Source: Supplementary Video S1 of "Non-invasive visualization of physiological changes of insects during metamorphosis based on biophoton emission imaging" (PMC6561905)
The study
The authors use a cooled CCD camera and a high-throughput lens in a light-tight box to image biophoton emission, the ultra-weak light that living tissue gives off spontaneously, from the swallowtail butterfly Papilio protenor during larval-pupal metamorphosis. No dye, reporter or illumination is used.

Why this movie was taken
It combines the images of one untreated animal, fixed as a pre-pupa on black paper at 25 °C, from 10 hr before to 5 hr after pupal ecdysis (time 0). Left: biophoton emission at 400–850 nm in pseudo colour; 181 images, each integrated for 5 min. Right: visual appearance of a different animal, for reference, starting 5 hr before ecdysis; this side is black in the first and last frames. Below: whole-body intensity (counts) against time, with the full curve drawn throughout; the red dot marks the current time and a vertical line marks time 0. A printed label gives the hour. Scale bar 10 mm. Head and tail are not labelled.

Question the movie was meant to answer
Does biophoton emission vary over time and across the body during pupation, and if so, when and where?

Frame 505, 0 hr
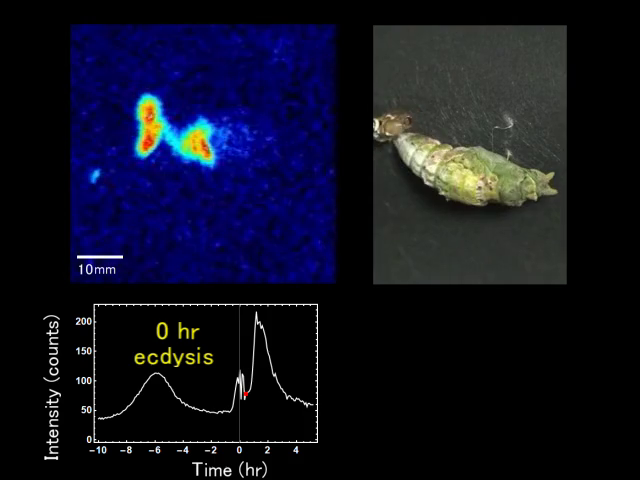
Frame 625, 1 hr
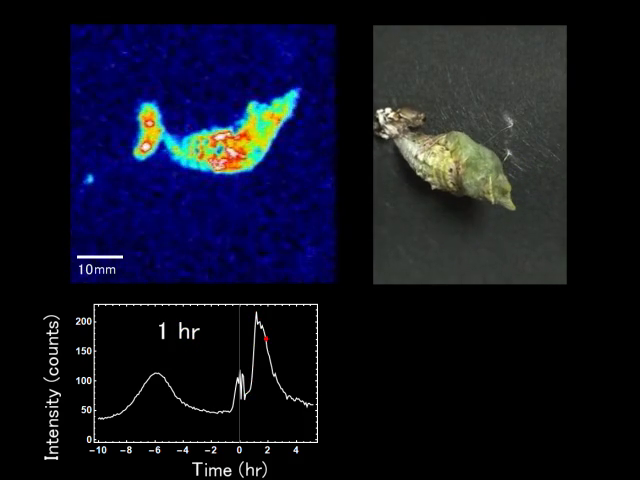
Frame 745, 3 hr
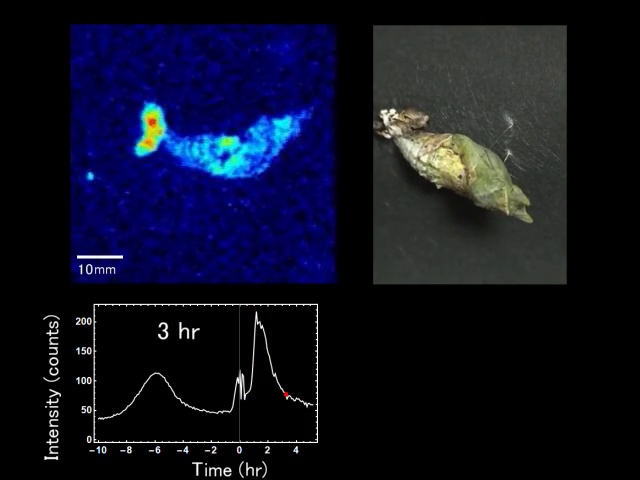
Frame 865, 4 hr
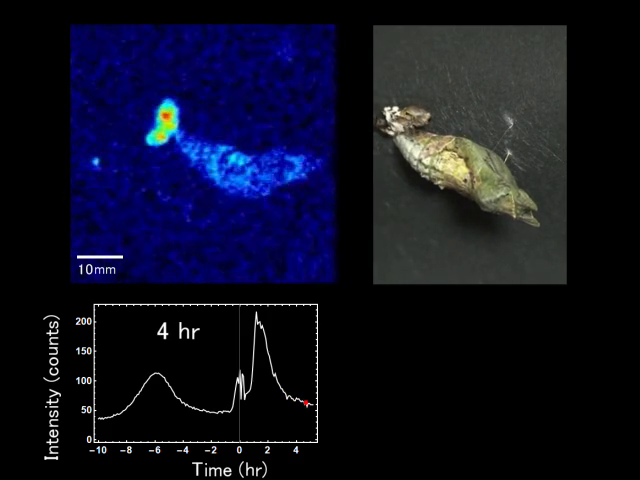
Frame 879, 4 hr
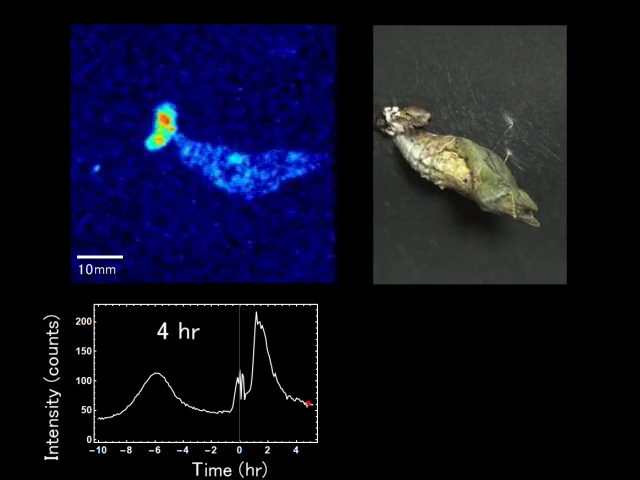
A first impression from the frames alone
Presumed cast skin glows for hours and does not follow the pupa's burst. Seen: a second luminous body separates from the animal at ecdysis, stays nearly steady while the pupa surges, then fades more slowly and ends several times brighter per area than the pupa. Inference: if this is the shed skin, strong oxidative emission here needs no living epidermis, and residual moulting fluid, bound oxidases or freshly aired cuticle could supply it. Its different time course also acts as an internal control against camera drift. The skin's identity rests on a reference video of a different animal.

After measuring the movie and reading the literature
Shed caterpillar skin keeps glowing for hours
In 4 of 4 swallowtails filmed as they turned into pupae, the skin just cast off gave off ultra-weak light for hours and faded more slowly than the pupa, a result the source paper already reports, plots for one animal and explains.

What this material cannot show is the chemistry: nobody isolated the skin, removed oxygen or blocked an enzyme. What it shows is a glowing body that separates from the animal when the swallowtail larva sheds its skin, in 4 of 4 animals.

I recovered approximate counts from the pseudo-colour with the printed colour bar and followed the body and the pupa with tracked outlines. From 0.4 to 1.6 hr after ecdysis the body's total light varied by about 3.4%, while the pupa's rose more than threefold. From 1.5 to 5 hr its apparent half-life was about 4.4 hr, against about 1.4 hr for the pupa. At the end it was about 2.4 times as bright per area, not clearly 'several times', and the larger pupa still gave more light in total. A fixed dividing line gave a much shorter skin half-life, because the body drifts across it; the tracked result is the safer one. Early clipping of the colour scale may hide some fading.

In Video S2, where #1 seems to be this animal, no skin brightened with its pupa (4 of 4). Three stayed steady and #4, where skin and abdomen overlap, fell by a quarter. From peak to end the skins kept 58-93% of their light and the pupae 30-55%. Final per-area ratios were 1.7-2.2.

The body is almost certainly the cast skin, and the authors say so. Fig. 1b plots the 'shed shell' with the shape I measured, Fig. 2d-f shows it, and Fig. S3b leaves it outside the pupal regions. The text calls it stronger than the pupa just after moulting and suggests oxidation of unsclerotized old cuticle with moulting fluid. That is the first reader's explanation in substance. It is plausible: moulting-fluid phenoloxidase stays active on new silkworm skin for up to 72 hr, and dead seed coats give oxygen-dependent light. Neither is a test on cast skin. Folding of a whole skin into a clump probably adds to its brightness per area, and carry-over of the abdominal glow seen just before ecdysis is not excluded.

Two small things remain: the shell's course in the other three animals, which the paper films but does not plot, and a correction. The Discussion says the shell returned to its original level within 5 hr; its own curve ends well above it.

The finding is real, but it is already reported, plotted and explained, so I score it low.

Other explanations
1. Living pupal tissue (abdomen tip): about 1%. FOR: the body touches the tail. AGAINST: abrupt separation, own time course, source label.
2. Camera drift or display scaling: about 1%. FOR: pseudo-colour is nonlinear and clips. AGAINST: flat background, opposite trends in the same images, the authors' raw-count curve has the same shape.
3. Geometry (a folded skin stacks its emission), as a main contributor to the per-area brightness: about 25%, compatible with the best explanation. FOR: about 1,300-2,100 px, against 5,000-6,600 for the pupa. AGAINST as the whole cause: the skin's total, about 86,000-88,000, exceeds the whole larva's at 10 hr before ecdysis (41,000) and at frame 413 (57,500). The larva at its pre-ecdysis peaks was brighter still (143,900 at frame 173; 192,800 at frame 459), so a carry-over of the abdominal glow just before ecdysis is not excluded.
4. Delayed luminescence from earlier light: under 2%; the animal had been in the dark box for 10 hr.
5. Microbes, or pupal light scattered by the skin: under 3%; immediate onset and no rise with the pupa (4 of 4).

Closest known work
PMC6561905 (opened; the source, nearest): same phenomenon, animal, curve and suggested cause. Left as new: only the shell's time course in animals #2-#4 and a fading rate.
PMC5671992 (opened, passages): moulting-fluid phenoloxidase active on new silkworm skin up to 72 hr; no light measured, not the cast skin.
PMC5031227 (opened, passages): dead bean seed coats give oxygen-dependent ultra-weak light; same principle of a dead covering that glows, but a plant.
PMC10899412, PMC9981976 (search results only, not opened): general reviews. Searches 19-21, 25 and 26 returned no other cast-skin or insect imaging study.

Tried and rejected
Uniform 5 frames per image: rejected, it put the last frame at 7 hr. Fixed dividing line: gave skin half-lives of 1.3-2.9 hr, against the claim; rejected because the body drifts across the line. Moving column cut (4.7 v 1.4 hr): jumped between images, replaced by tracked masks. Camera drift: background flat. A small speck left of the tail brightens only after ecdysis (about 8 to 30, then about 14.5; control 0.7-5.3). Its identity is unknown and the box catches the larval tail earlier, so nothing is built on it.

